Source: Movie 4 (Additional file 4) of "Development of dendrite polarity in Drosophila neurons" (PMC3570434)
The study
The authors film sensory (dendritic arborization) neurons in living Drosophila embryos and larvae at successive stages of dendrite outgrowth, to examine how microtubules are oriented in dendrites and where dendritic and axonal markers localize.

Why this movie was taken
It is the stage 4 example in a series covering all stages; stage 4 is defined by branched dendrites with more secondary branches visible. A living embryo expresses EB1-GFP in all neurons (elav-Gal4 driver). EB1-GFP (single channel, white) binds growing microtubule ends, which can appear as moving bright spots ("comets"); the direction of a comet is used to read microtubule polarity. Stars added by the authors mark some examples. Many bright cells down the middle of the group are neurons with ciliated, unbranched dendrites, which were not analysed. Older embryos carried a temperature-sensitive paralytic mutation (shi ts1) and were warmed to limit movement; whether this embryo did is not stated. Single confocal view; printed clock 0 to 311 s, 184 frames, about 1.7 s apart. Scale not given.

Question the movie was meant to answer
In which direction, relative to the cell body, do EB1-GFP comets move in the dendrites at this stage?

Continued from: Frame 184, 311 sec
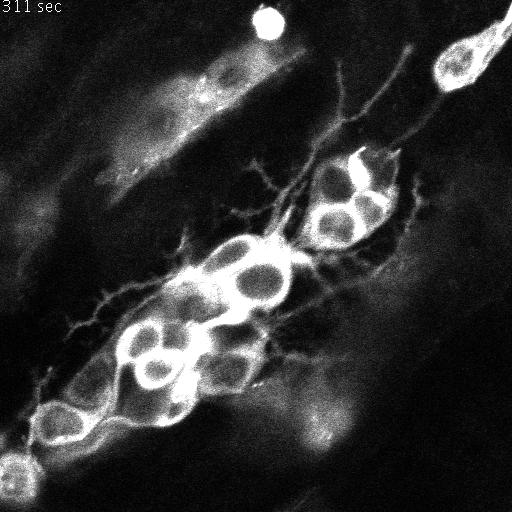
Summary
These embryonic sensory neurons are building branched dendrites around microtubule tracks, with EB1-GFP binding growing plus ends and also filling the cytoplasm. Tissue movement dominated the first 30 s. At 18 s the dendrites left the section while somata and a probable axon bundle sharpened, and by 23–30 s the dendrites were back in place. The arbor thus lies in a tilted layer at a different depth from much of the cluster. Smaller depth changes recurred near 139 and 176 s, and a brief jolt at 210 s had recovered by 214 s; muscle activity is the probable cause, though refocusing is not excluded for the depth changes.

From about 30 s, EB1-GFP comets could be followed in the dendrites, many toward the cell bodies and some away. The main scaffold was stable: both fork arms have nearly the same length at 0 and 311 s. Fine twigs changed shape, notably at 69–108 s, probably through filopodial remodelling. EB1-GFP spots also came and went in dimmer cells for most of the movie.

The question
At this stage comets move in both directions, so dendritic microtubule polarity is mixed. In the flanking dendrite nearest the somata, inward comets ran at about 30–93, 54–142 and 142–270 s, and an outward one at about 135–241 s; the last two passed each other at 207–209 s. On the main shaft, the authors' stars follow an outward comet at 248–255 s and an inward one at 275–282 s, and further inward runs began at about 122, 161 and 180 s. Inward runs, which imply minus-end-out microtubules, outnumbered outward ones by very roughly two to one. This fits work on these neurons reporting that dendrites become progressively more minus-end-out, with most dynamic microtubules so oriented two days after hatching (PMC7394546). Most comets needed about a minute to cover one large nucleus's length. The limits are one embryo, a small sample, flanking-dendrite somata inferred from dendrite shape, and parallel strands in the shaft. The recurring bright segment at the shaft's base stayed put, so it was not a comet.

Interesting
1. Opposite comets passed each other in one slender flanking dendrite (207–209 s), so both orientations may coexist in a single branch rather than being segregated between branches. Fairly sure of the crossing; less sure that only one process is present. Test: label single neurons and repeat the tracking.

2. The long peripheral cell flanking the cluster contains at least two dark, nucleus-like ovals (69, 311 s), so it may be a multinucleate muscle with weak driver activity, or several adjoining cells. One EB1-GFP spot crossed a nucleus there (112–136 s) at comet-like speed, so its microtubules may be non-neuronal. Low to moderate confidence in the identity. Test: muscle and neuronal markers with a membrane label.

3. Fine twigs changed shape while the main dendrites held their length. Exploration may precede stabilisation, perhaps by microtubule entry. Moderately sure, since tilt contributes. Test: fast z-stacks with actin and EB1 markers, scoring whether twigs that gain comets persist.

